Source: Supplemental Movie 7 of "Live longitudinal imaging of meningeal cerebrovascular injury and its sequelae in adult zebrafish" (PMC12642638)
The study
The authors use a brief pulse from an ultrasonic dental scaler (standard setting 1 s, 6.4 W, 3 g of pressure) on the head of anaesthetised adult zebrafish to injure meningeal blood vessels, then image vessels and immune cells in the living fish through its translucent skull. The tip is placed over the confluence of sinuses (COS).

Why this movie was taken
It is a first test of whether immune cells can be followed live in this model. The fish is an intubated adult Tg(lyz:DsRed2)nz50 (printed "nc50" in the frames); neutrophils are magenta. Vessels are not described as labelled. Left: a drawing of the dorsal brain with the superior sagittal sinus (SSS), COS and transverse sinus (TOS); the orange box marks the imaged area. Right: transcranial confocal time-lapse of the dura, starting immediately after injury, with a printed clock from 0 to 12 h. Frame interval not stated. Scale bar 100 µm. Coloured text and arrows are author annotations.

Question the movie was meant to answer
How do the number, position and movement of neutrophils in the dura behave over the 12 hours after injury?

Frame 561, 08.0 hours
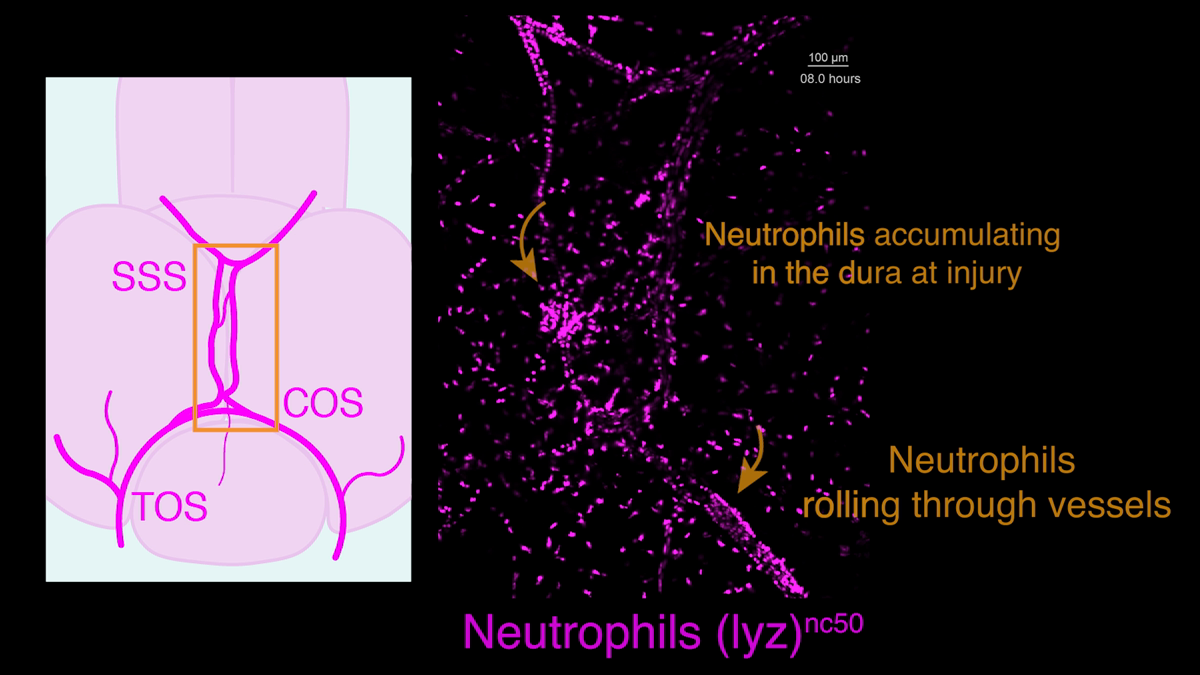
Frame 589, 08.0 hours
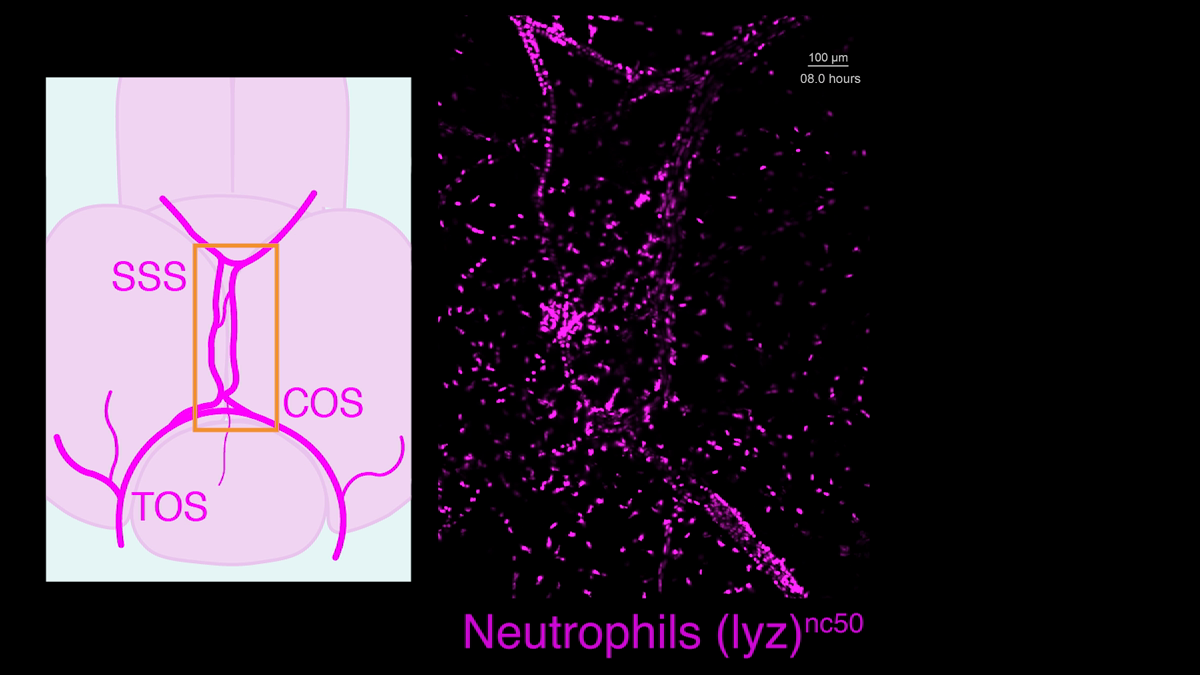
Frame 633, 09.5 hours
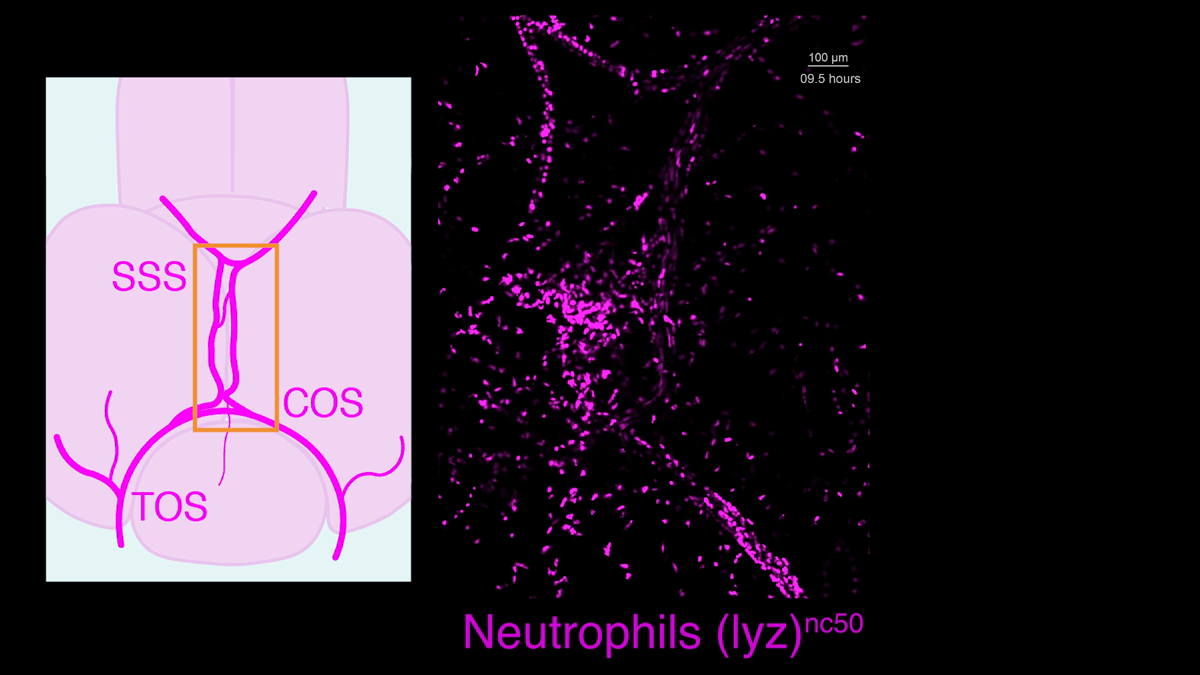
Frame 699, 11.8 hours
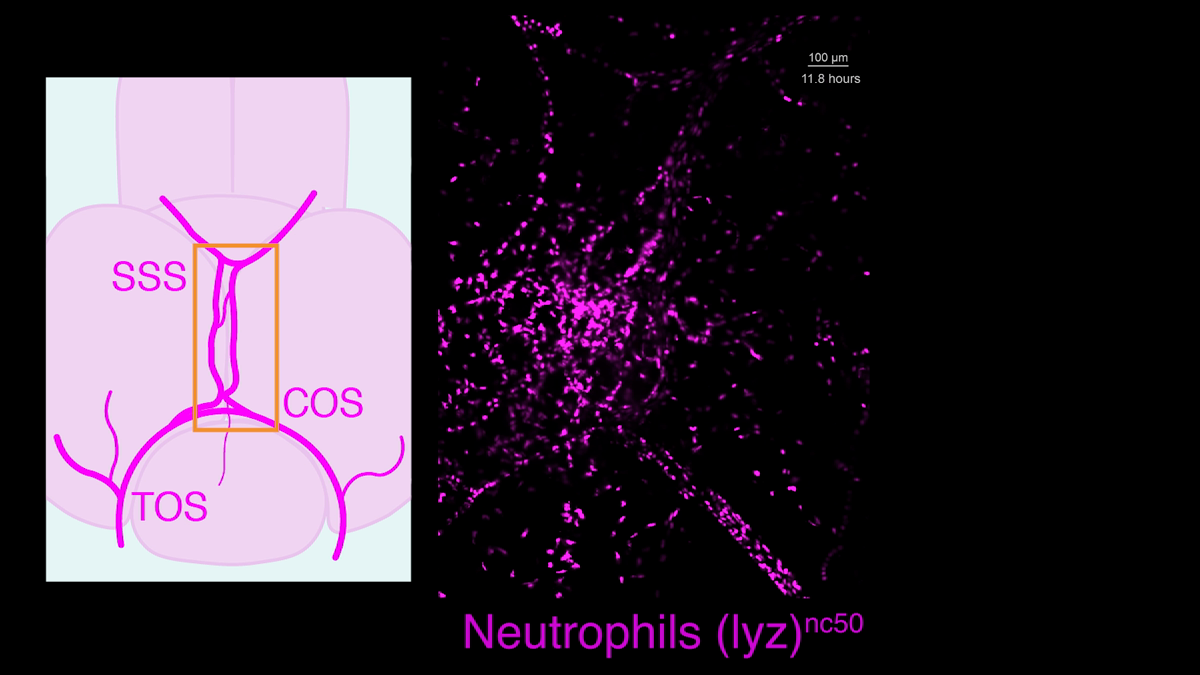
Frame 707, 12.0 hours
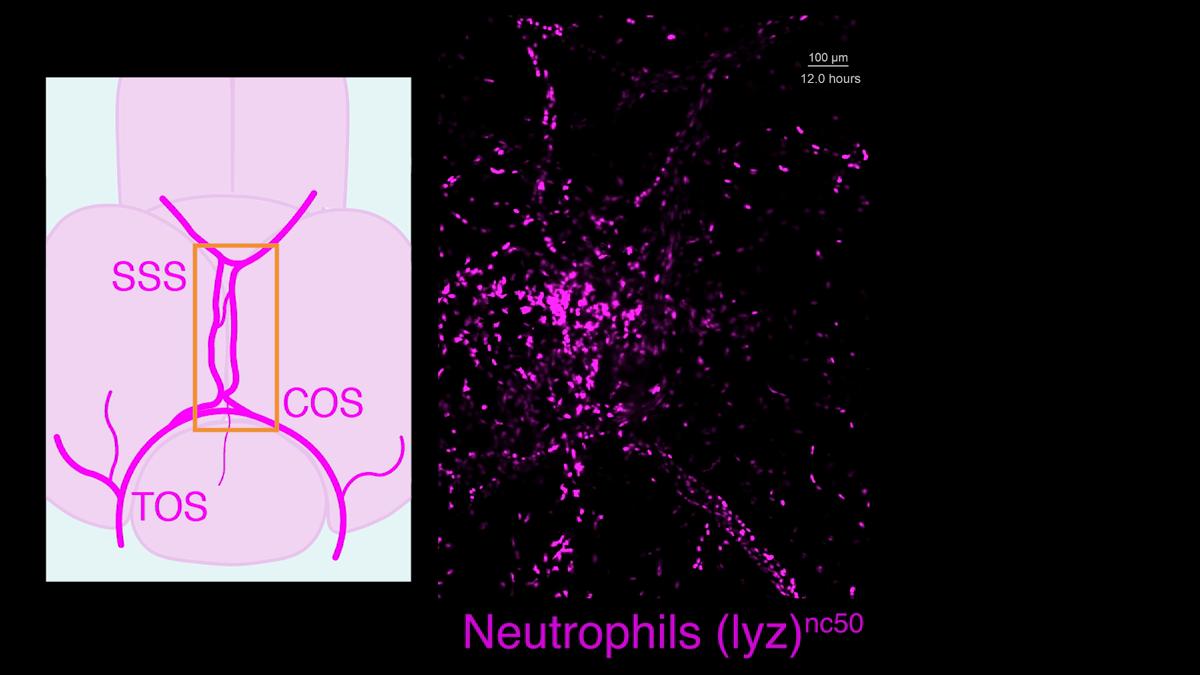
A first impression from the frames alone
The lasting neutrophil accumulation is one-sided and centred well anterior to the intended contact point. Seen: from about 8.7 to 12.0 h a dense core persists at this junction. By 11-12 h it is surrounded by a patch of separate cells wider than any sinus. Notes 16 and the summary place it nearly 300 µm anterior to the confluence, where the tip was placed. The confluence itself ends with only a loose scatter. Known: neutrophils usually gather where damage or attractant is strongest. Inference: the vessel may have failed at a mechanically weak branch point away from the tip, or the branch point may trap cells whatever the wound position. If damage is focused at junctions, that would change how the injury model is interpreted.

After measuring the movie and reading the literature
Neutrophil cluster sits anterior to the aimed-at spot
In one zebrafish whose head was tapped with ultrasound over a vein junction, neutrophils ended up densest about 0.2-0.26 mm in front of and slightly left of that junction, perhaps because that is where this fish was really hurt, which the movie cannot test.

What cannot be tested comes first. This is one fish, with no labelled vessels, no bleed image and no record of where the tip landed. The wound itself was never located, so any cause is inference.

What is seen is firm. The tip was meant to rest over the confluence, where the midline sinus meets the transverse sinus. From 8 hours on, the densest spot in the central region lies within 100 µm of the corner where the diagonal vessel meets the left curved channel in 23 of 23 time points. It sits a median 260 µm anterior and 55 µm left of the confluence by the movie's scale bar, or about 190 µm away by the bar in Fig 6B. The finding survives changes in threshold, radius and brightness normalisation (0.54 against 0.19).

Two measurements soften the story. First, the anterior focus was not always dominant. At about 5.5-8 hours the corner beat the confluence in only 5 of 13 time points at the middle setting (2 to 12 of 13 across settings). The confluence gathered cells, then lost them. Second, right-hand and confluence cells dim late while core cells do not, which exaggerates the one-sided look. Normalised, the left tissue still exceeds the right, about threefold.

The plainest reading is that this is the wound or clot in this animal. The movie's caption calls the cluster the injury. Bleeding in other fish is irregular and often anterior or to one side, and the confluence is a plexus that differs between fish. Against it, the marked injury or vessel gap in Fig 5N and 5Q is at or behind the confluence.

The first reader's idea of a vessel breaking at a weak branch did poorly on the one test available. The left limb segment leading to the corner stays more occupied than 8 of 8 parallel control lines in all three periods, so no lasting break is seen. Trapping by the branch is weakened because four other branch points hold no late mass, yet the confluence's hours-long gathering speaks for it.

No other movie can test repetition: 0 of 5 opened show neutrophils with an identifiable confluence. Fig 6C-G already shows the cluster, and swarming at a damage focus is known in larvae (PMC8298094). What remains is a measured offset in one fish, unremarked in the passages I read of either version: a caution about assuming target equals wound, not evidence that junctions focus damage.

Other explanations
1. Branch-point trapping or slowed flow sets the focus wherever the wound is: about 20%. For: the stream piles up at the junction from the start. Against: other junctions do not hold a late mass (last-14 lit area at threshold 40, radius 30: core 0.69; right-limb fork 0.14, left side-branch 0.14, transverse start 0.12, top fork 0.07), although the confluence did for some hours, which favours trapping.
2. Vessel failure at a weak branch away from the tip: about 10%. Test run, came out against a lasting break: the left-limb segment leading into the core is more occupied than 8 of 8 parallel control lines in all three periods (0.36 v 0.12-0.24; 0.60 v 0.33-0.50; 0.62 v 0.37-0.58), so it still carries or lines up cells. A partial leak is not excluded.
3. Self-amplifying swarm around early arrested cells, focus partly chance: about 10% as sole cause; compatible with the main reading.
4. Display effect alone: about 5%; brightness normalisation leaves 0.54 v 0.19.

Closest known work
PMC12642638 (opened): same fish and movie, cluster shown and called the injury site; left over: its measured offset from the stated target. PMC13107746 (opened, passages): journal version, same stills; no offset in passages found. PMC8298094 (opened, passages): larval swarms form around a pioneer neutrophil at a tail wound; same focal clustering, different tissue, no sinuses. PMC7372224 and PMC6008471 (abstracts only, not opened): swarm reinforcement at a wound core; vessel geometry and leukocyte adhesion in vitro.

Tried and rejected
Left-limb rupture: control lines show the segment stays more occupied than its surroundings, 8 of 8 lines in each of 3 periods, replacing my earlier inconclusive two-line test. Drift. Count-based peaks: jump between right limb, core and confluence and miss the late rise. Pure dimming artefact: rejected by normalised thresholds.

